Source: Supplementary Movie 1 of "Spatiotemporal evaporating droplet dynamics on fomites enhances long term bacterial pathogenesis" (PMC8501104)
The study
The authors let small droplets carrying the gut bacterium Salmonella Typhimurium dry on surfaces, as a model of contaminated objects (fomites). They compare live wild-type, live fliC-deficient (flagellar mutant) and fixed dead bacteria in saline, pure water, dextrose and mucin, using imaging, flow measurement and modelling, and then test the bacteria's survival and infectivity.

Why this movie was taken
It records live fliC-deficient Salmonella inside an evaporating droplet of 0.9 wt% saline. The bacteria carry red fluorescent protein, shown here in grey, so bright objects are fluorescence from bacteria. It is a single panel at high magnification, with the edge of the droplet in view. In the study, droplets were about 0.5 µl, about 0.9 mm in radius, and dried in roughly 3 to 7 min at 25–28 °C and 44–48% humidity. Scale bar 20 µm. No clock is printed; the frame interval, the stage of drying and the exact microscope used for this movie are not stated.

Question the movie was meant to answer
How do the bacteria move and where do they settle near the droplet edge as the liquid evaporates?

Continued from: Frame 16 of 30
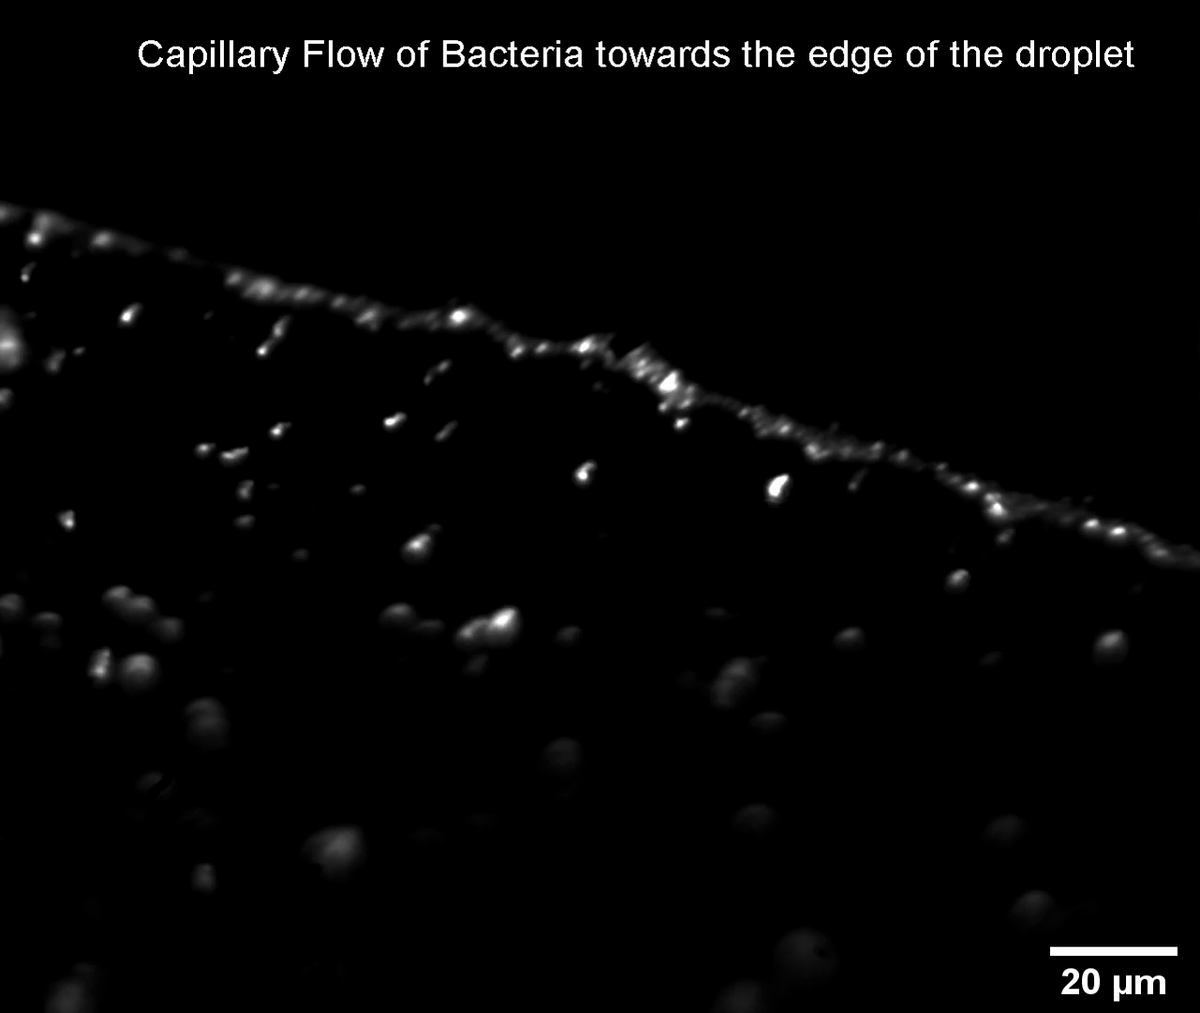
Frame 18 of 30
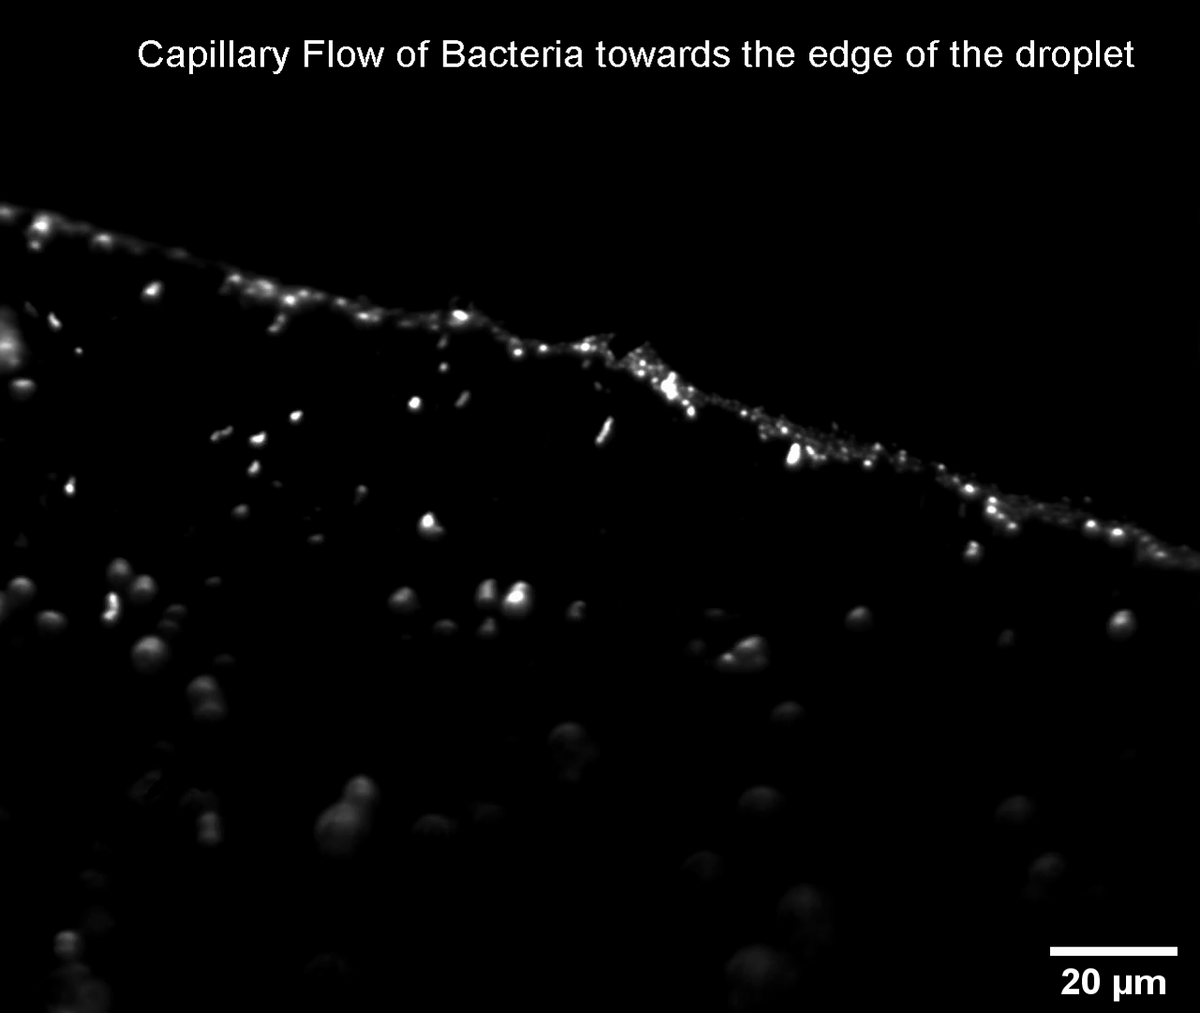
Capillary flow carries more FliC-deficient bacteria to the rim, and some that had paused complete the trip. Right of mid-edge, a bright rod advances about 5–6 µm over two frame steps and meets the band's inner face; a fainter rod beside it merges with the band. The spot I called snagged resumes moving and closes its short gap, so any hold was temporary, perhaps from surface drag.

The crooked pair on the left splits into two bodies at frame 17, then one appears to enter the band while the other trails by about 4 µm. That weakens the case for a firm link. Likewise, the rod that reached a stationary cell is now probably past it, with two spots about 4 µm apart, so contact again did not ensure capture.

Deeper, one blur draws ahead of another, consistent with layered flow. The band has come back into focus, so its many newly distinct spots cannot all be counted as arrivals.

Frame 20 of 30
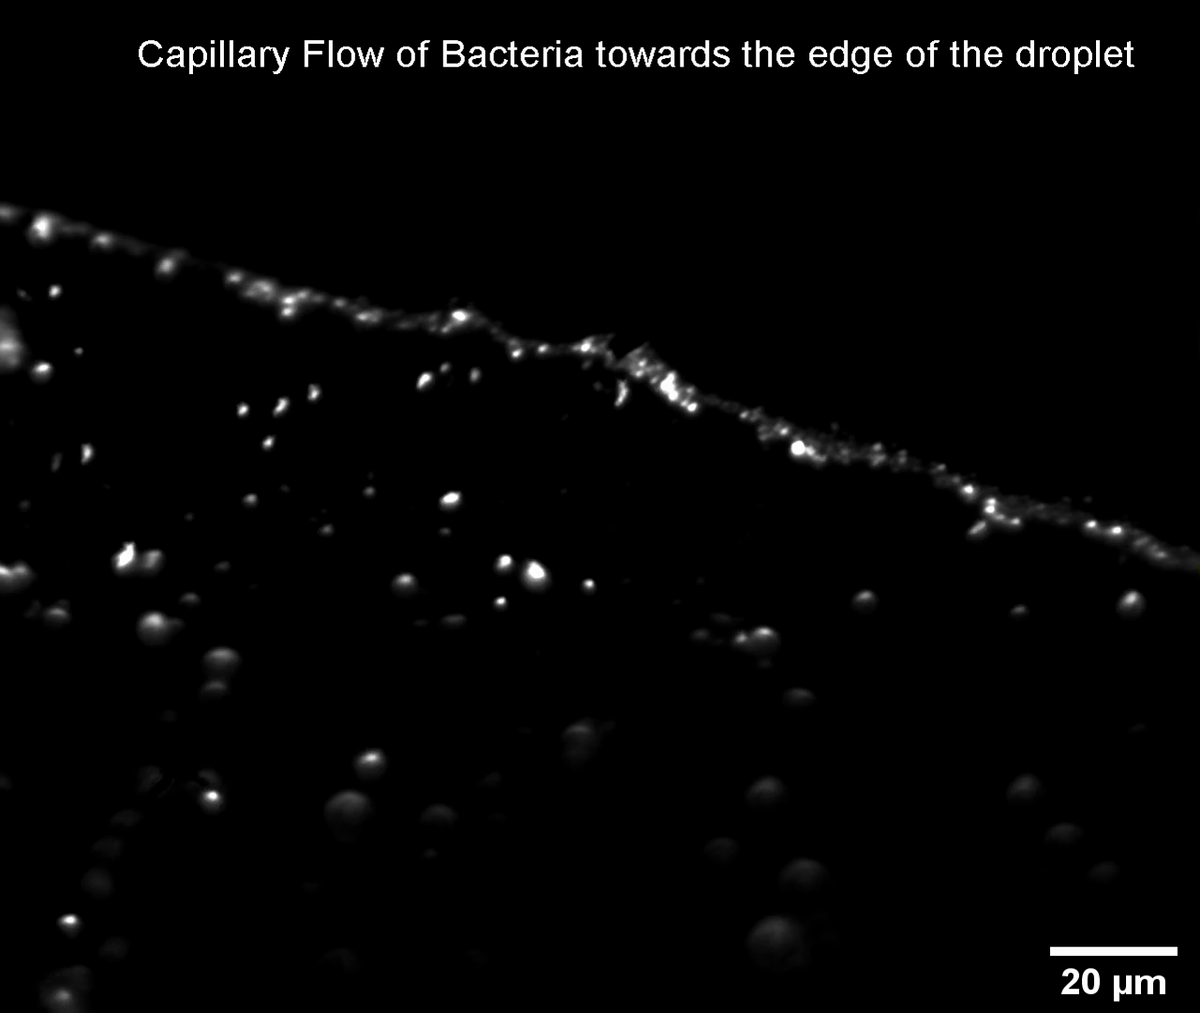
Capillary flow keeps carrying FliC-deficient cells to the rim, filling sparse as well as crowded stretches. On the left, a cell travels about 5 µm into a thin part of the band, while a fainter one nearby becomes a bright spot on a clump's inner face by frame 19 and stays. The bright rod right of mid-edge becomes a compact spot and also holds, supporting capture. The rod that met a stationary cell has apparently reached the rim while that cell stays put, confirming it passed.

Four rods on the left advance together by 5–6 µm with nearly constant spacing, better explained by shared flow than by independent swimming. Elsewhere speeds diverge: a bright chain covers about 8 µm, catching a blurred cell, while its neighbour covers 4 µm; many right-hand cells manage only about 3 µm. Height or wall drag could explain this. Cells are now mostly sharp out to about 50 µm from the rim but still blurred deeper in. A sharp zone that spreads inward fits a thinning liquid wedge confining cells near the focal plane, though focus changes may add to it.

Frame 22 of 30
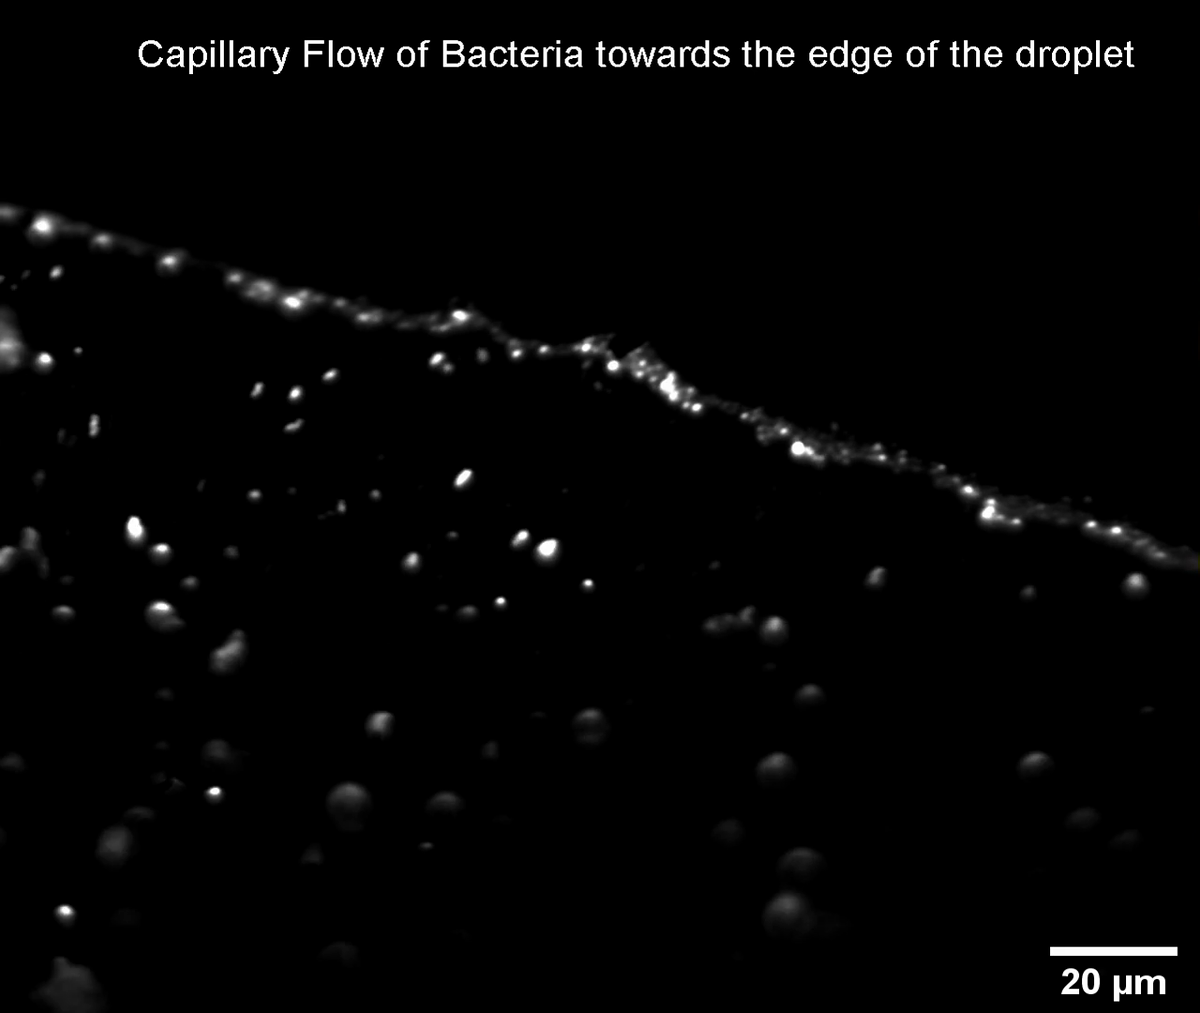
Capillary flow still delivers FliC-deficient cells to the rim, but the cells I can follow are advancing more slowly, and the band's own inward creep has nearly stopped. The curved rod inside mid-edge covers about 4 µm, reaches the band by frame 21 and holds there as a compact spot. On the right flank, a streak folds into the clump it lay beside.

The four left-hand rods keep the same heading, but slow from 5–6 to roughly 3–5 µm over two frame steps. The hindmost gains on its neighbours, so their near-constant spacing was temporary, probably because each rides a slightly different flow layer. Most deeper cells cover about 2–5 µm and the fastest about 6 µm, less than the 11–14 µm seen earlier. Two compact spots in mid-field, roughly 40 µm from the rim, do not move at all while neighbours pass, so they have probably stuck to the substrate. Local variation or height could explain the slower pace, but there is no sign yet of the late surge known from other drying droplets.

Two stacked blurs on the left now overlap as one oblique body, though earlier pairs separated, so linkage is unproven.

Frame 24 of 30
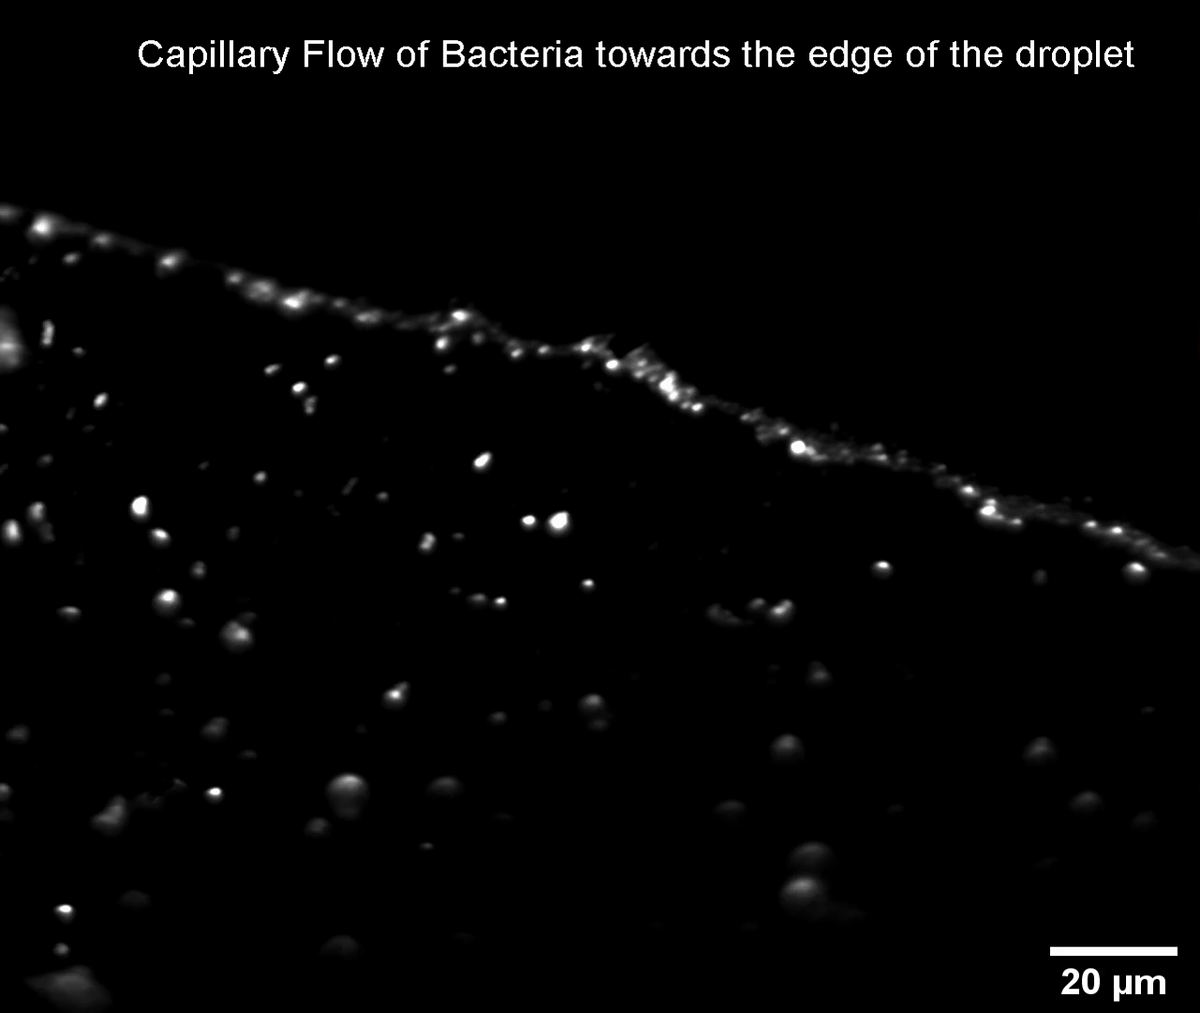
Capillary flow is still carrying FliC-deficient bacteria toward the pinned rim, but this interval shows mostly transit, with no unmistakable new capture and little change in the band. Several cells close in: one near mid-edge advances about 2.5 µm and ends roughly 3 µm short, while its close neighbour barely moves, probably held by surface drag or adhesion.

The slower pace persists. Most moving cells cover about 2–4 µm over two frame steps and the fastest about 5 µm, with no speed-up at the rim to suggest a late surge. On the left, the hindmost of the four rods gains on one neighbour, narrowing their gap from about 5 to 3 µm, as expected for cells in different flow layers.

Several bright rods turn or shorten from frame to frame while keeping their rimward course, which fits passive rotation in shear or by thermal motion better than steering. The oblique body becomes a bright core with a faint lobe and advances about 3 µm; linkage remains unproven.

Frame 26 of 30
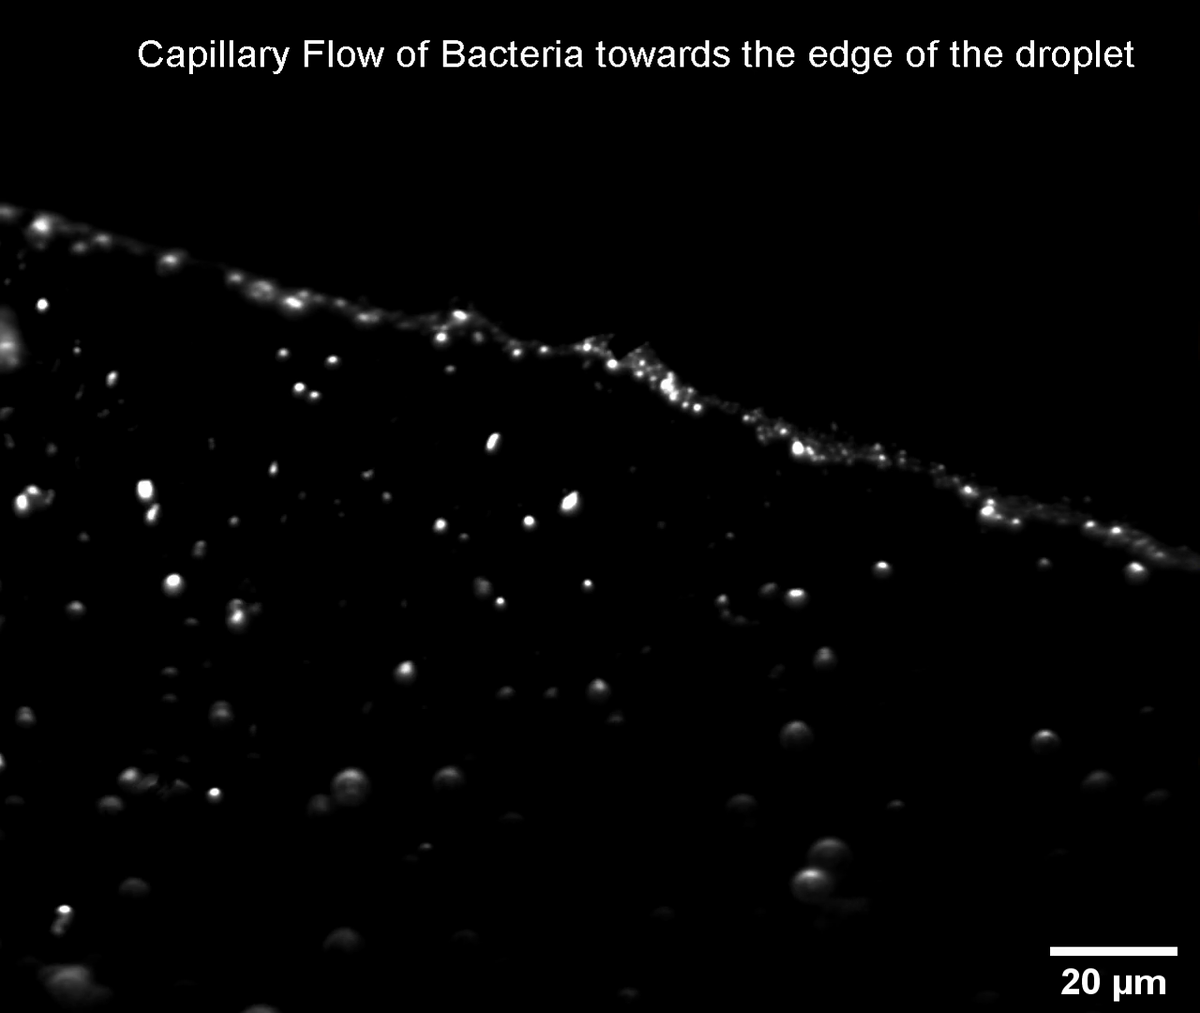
Several bacteria now come to rest before they reach the band, even as capillary flow carries others toward the rim at the slower recent pace. The four left-hand rods that advanced together have all become compact spots and stopped about 10–16 µm inside the rim, the leaders first and the hindmost last. The cell just short of the band at mid-edge has stopped too. Moving cells around them keep going, so adhesion to the substrate fits better than stagnant liquid.

Most moving cells cover about 2–4 µm over these two frame steps and the fastest about 5–6 µm, still without a late surge. Near the left end of the rim, a faint cell advances about 2 µm to the band's inner face, a probable capture if it holds.

Uneven flow continues to bring cells together and pull them apart. The two bright left-hand rods close from about 5.5 to 4 µm, and a pair at the far left from about 5 to 2.5 µm. In contrast, an elongated blur deeper on the left separates into two bodies about 5 µm apart, which argues for overlap or loose association there. Deep on the left, a mobile cell closes about 4 µm onto a fixed one; whether it sticks is not yet clear.

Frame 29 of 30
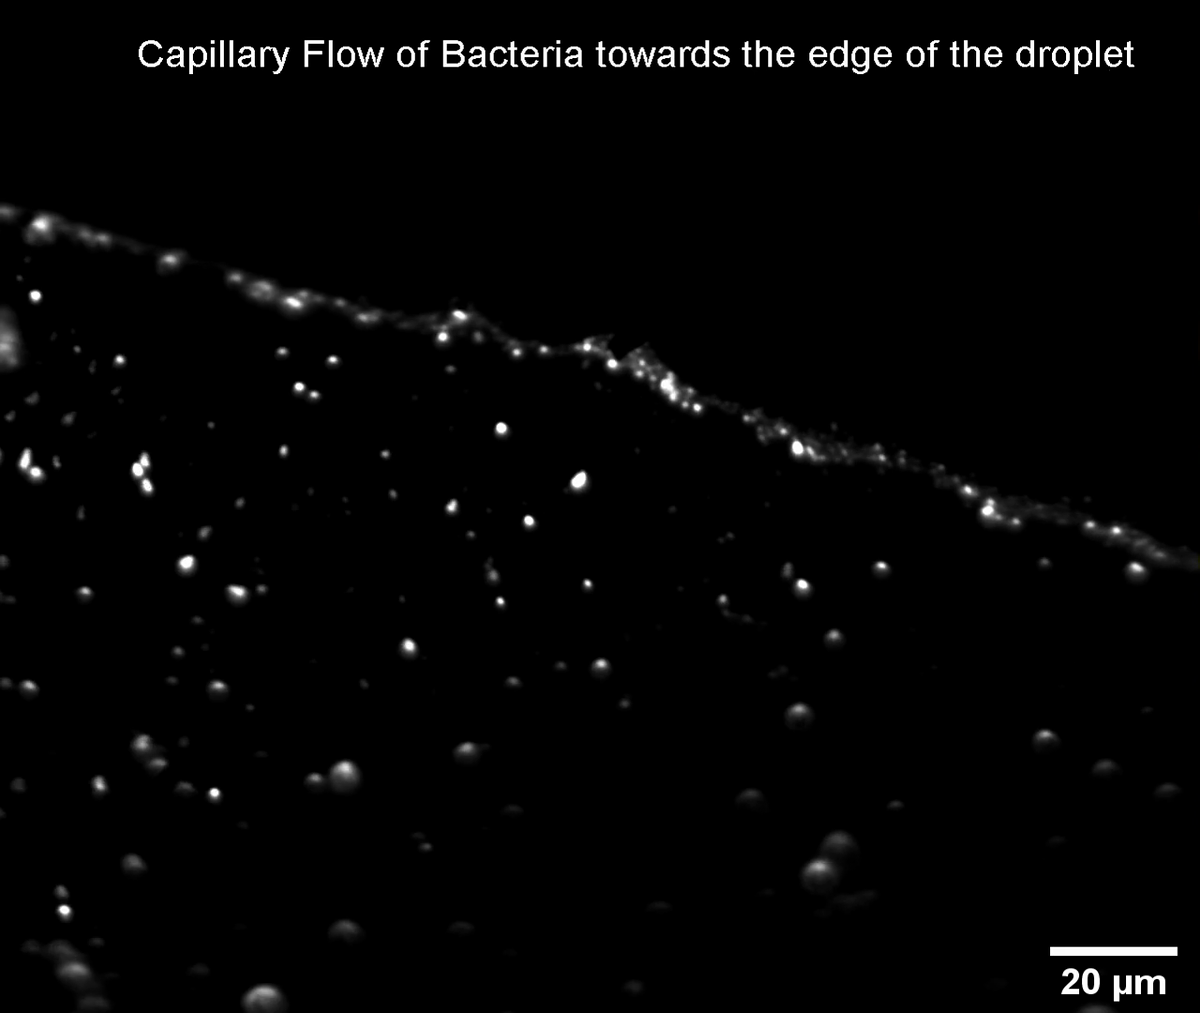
Capillary flow still pushes the FliC-deficient bacteria toward the rim, but it continues to weaken. Most moving cells now need three frame steps to cover about 2–4 µm, and the fastest cover 5–7 µm. Concentrated salt could lower evaporation at the rim. It can also change the circulation: salt enriched at a contact line generally draws surface liquid toward it [PMC9682619], so any return current would run inward below. No suspended cell is seen moving inward here, and RFP does not report the salt.

The probable capture near the left end of the rim is now firmer: that cell merges with the band by frame 27 and stays. In contrast, the newcomer deep on the left does not stick. It merges with the fixed cell's image, then emerges about 3 µm beyond it on the rimward side. The four rods that halted inside the left rim hold their positions as other cells drift, as expected for substrate adhesion.

One bright far-left pair turns while advancing, either tumbling as a unit in shear or overtaking. Nearby, one body of the two left-hand rods elongates, bends and resolves into two spots, so it was probably two cells or a linked pair turning.

